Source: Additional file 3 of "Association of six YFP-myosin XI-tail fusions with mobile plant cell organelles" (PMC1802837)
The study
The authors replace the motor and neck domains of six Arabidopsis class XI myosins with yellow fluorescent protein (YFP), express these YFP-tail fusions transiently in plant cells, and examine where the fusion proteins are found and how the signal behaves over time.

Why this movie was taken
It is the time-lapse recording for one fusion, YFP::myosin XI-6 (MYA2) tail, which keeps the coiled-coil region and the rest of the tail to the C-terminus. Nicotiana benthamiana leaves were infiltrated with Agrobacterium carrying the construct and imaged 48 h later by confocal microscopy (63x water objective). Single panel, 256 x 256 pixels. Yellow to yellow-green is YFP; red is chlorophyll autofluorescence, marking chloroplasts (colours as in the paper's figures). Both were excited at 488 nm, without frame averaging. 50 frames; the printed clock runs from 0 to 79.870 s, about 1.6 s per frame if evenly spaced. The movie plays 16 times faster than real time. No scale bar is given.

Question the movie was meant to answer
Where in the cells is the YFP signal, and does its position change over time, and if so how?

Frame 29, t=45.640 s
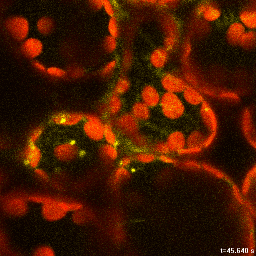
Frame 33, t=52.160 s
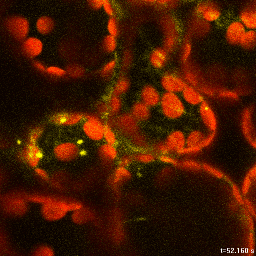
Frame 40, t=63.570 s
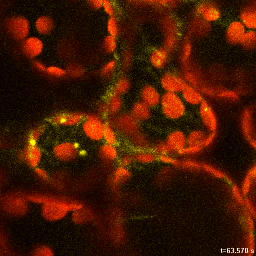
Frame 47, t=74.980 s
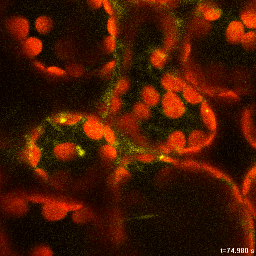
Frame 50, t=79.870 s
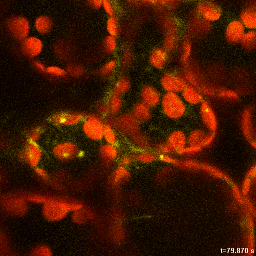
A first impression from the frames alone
One chloroplast temporarily carries a bright, shape-changing YFP-tail pattern. From about 47-52 s this chloroplast, plain earlier, shows YFP-tail signal over its face. The signal looks like spots, then a streak or cross, then a diagonal bar, then two spots, and it is fading by about 68-70 s. Nearby central-lobe chloroplasts show nothing comparable in these seconds, and the notes missed it. Part of the cause is probably the optical section rising or falling to the chloroplast's surface. A focal change alone does not readily explain a pattern that rearranges within a few seconds. Inference: mobile cytoplasm, tubules or several tail-bearing bodies are passing over one chloroplast face, or a chloroplast-associated structure briefly binds the tail.

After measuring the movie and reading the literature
Glowing myosin-tail label shimmers over one chloroplast
As the microscope's view slid to a slightly different depth, one chloroplast came to show a shifting patch of labelled myosin tail for about 20-25 seconds; moving cytoplasm or small organelles lying against it is the likeliest cause, but this was not tested with a marker.

Untested first: there is no z-stack, organelle marker or second example, so what the label is, and whether it touches the chloroplast, cannot be shown here.

In a leaf cell making YFP fused to the MYA2 tail, one chloroplast of 38 scored positions, in one movie, carries a yellow pattern that changes shape for about 20-25 s. It is real. Local YFP contrast rises from 18.7±5.1 to 39-60 and peaks at 118 at 60 s. Mean red falls as mean YFP rises, so chlorophyll leakage is not the cause.

The onset goes with focus. A chlorophyll-based index from the rest of the field swings between frames 27 and 33; central-lobe chloroplasts dim and other structures appear. A second chloroplast, at the top right, gains YFP contrast over the same seconds. Faint spots at frames 23-26 coincide with an earlier focus wobble.

Focus of the whole field does not explain the rearrangement. Noise-scaled change in frames 33-43 is 3.4 for the target, the highest of 38, against 0.87 earlier; only one other site, where bright bodies pass, exceeds 1.5 (1.77). Between frames 39 and 43, with the index at 0.96-0.98, the target scores 4.0 and five comparison sites 0.69-1.34. One spot stays near (161,56) for about 30 s; a lower one comes, vanishes at frame 38 and returns. Combined, they make the bar, cross and paired spots.

Some measurements go against a simple story. The second chloroplast revealed by the focal shift hardly rearranges (0.94). The peak at frame 38 coincides with a small field step. Red and YFP over the target rise together step by step (r=0.48; area r=0.74), which leaves room for small z-motion of this chloroplast, although displayed yellow contains red and step size is ordinary. A stricter threshold flags only frame 38.

The likeliest reading, about 75% and inferred, is mobile cytoplasm, strands or small tail-bearing bodies against the chloroplast face. A strand reaches it in frames 22-31. In the one fair comparison movie, bright bodies sit at chloroplast edges, but the face pattern is absent (0 of 41). The paper reports motile vesicles, no chloroplast interaction, and a mean speed near 0.8 µm/s; its panels of this construct show puncta only. A rearranging ER cage around plastids and peroxisomes against chloroplasts are already known. What is new is one instance with this tail; binding to the envelope is possible (about 6%) and not supported.

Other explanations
Focal change alone over static label: explains onset; field focus is steady during the rearrangement (2.35-4.0 against about 1). Local z-motion of this one chloroplast was tested: chlorophyll step variation in a YFP-poor part is 4.46, within the neighbours' 3.05-4.86. But YFP contrast and red brightness rise together (level r=0.65, step r=0.48 over 10 steps; chloroplast red area step r=0.74). Displayed yellow contains red, so this is contaminated, but it counts against a clean exclusion. About 13%.
Chloroplast-associated structure transiently binding the tail (envelope patch, contact site, stromule base): spot A's position fits; onset with the focal shift, 1 of 38 incidence, and the paper's no-interaction statement do not favour it. About 8%.
Docked peroxisome rather than loose cytoplasm: included in the main reading; cannot be told apart here.
Bleed-through: mean R and G diverge; about 2%, given the same positive R-G step correlation.
Noise, saturation, spliced frames: excluded by; raw G reaches 251 only at the frame-38 peak; about 2% together.

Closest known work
Nearest: PMC10726010 (opened, passages): a loose, continuously rearranging ER cage around every plastid with transient contacts. Same: label rearranging around a plastid. Differs: ER marker, not a myosin tail.
PMC1802837 (source, opened): same movie; motile XI-6 bodies, peroxisome co-localisation for the nocoil form; event not reported.
PMC9632854 (opened, passages): peroxisomes move on actin-myosin, physically interact with chloroplasts and elongate in light. Differs: distances, no myosin tail.
PMC3807578 (opened, passages): XI-F PAL sub-domain labels plastids and stromules (Sattarzadeh 2009, not opened); the XI-2 (MYA2) PAL labels the plasma membrane. Weighs mildly against direct plastid binding, since it is a 42-residue fragment.
PMC4033215 (opened, passages): myosin tails as puncta or diffuse; XI-2 tail reduces ER remodelling.
PMC13012880 (opened, passages): organelle motility and contact, no tail label.
Left as new: only this single instance with the MYA2 tail; no new mechanism.

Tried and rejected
XY drift, duplicate frames and bleed-through rejected as causes. Pattern-correlation lag test was uninformative because static chlorophyll shape dominates. Spatial R-G correlation within the target is mostly positive and not usable, because displayed yellow contains red. Local z-motion test was inconclusive: step size ordinary, but red and YFP rise together. S7 run-length test catches edge bodies, so it is not a repeat. In the same call a stricter contrast threshold (median+35, 5 px) flagged the target in only 1 frame of 50, so the effect outside frame 38 is moderate in brightness. The 'only this chloroplast' claim was narrowed: topR brightens too, and (32,154) also rearranges (1.77).

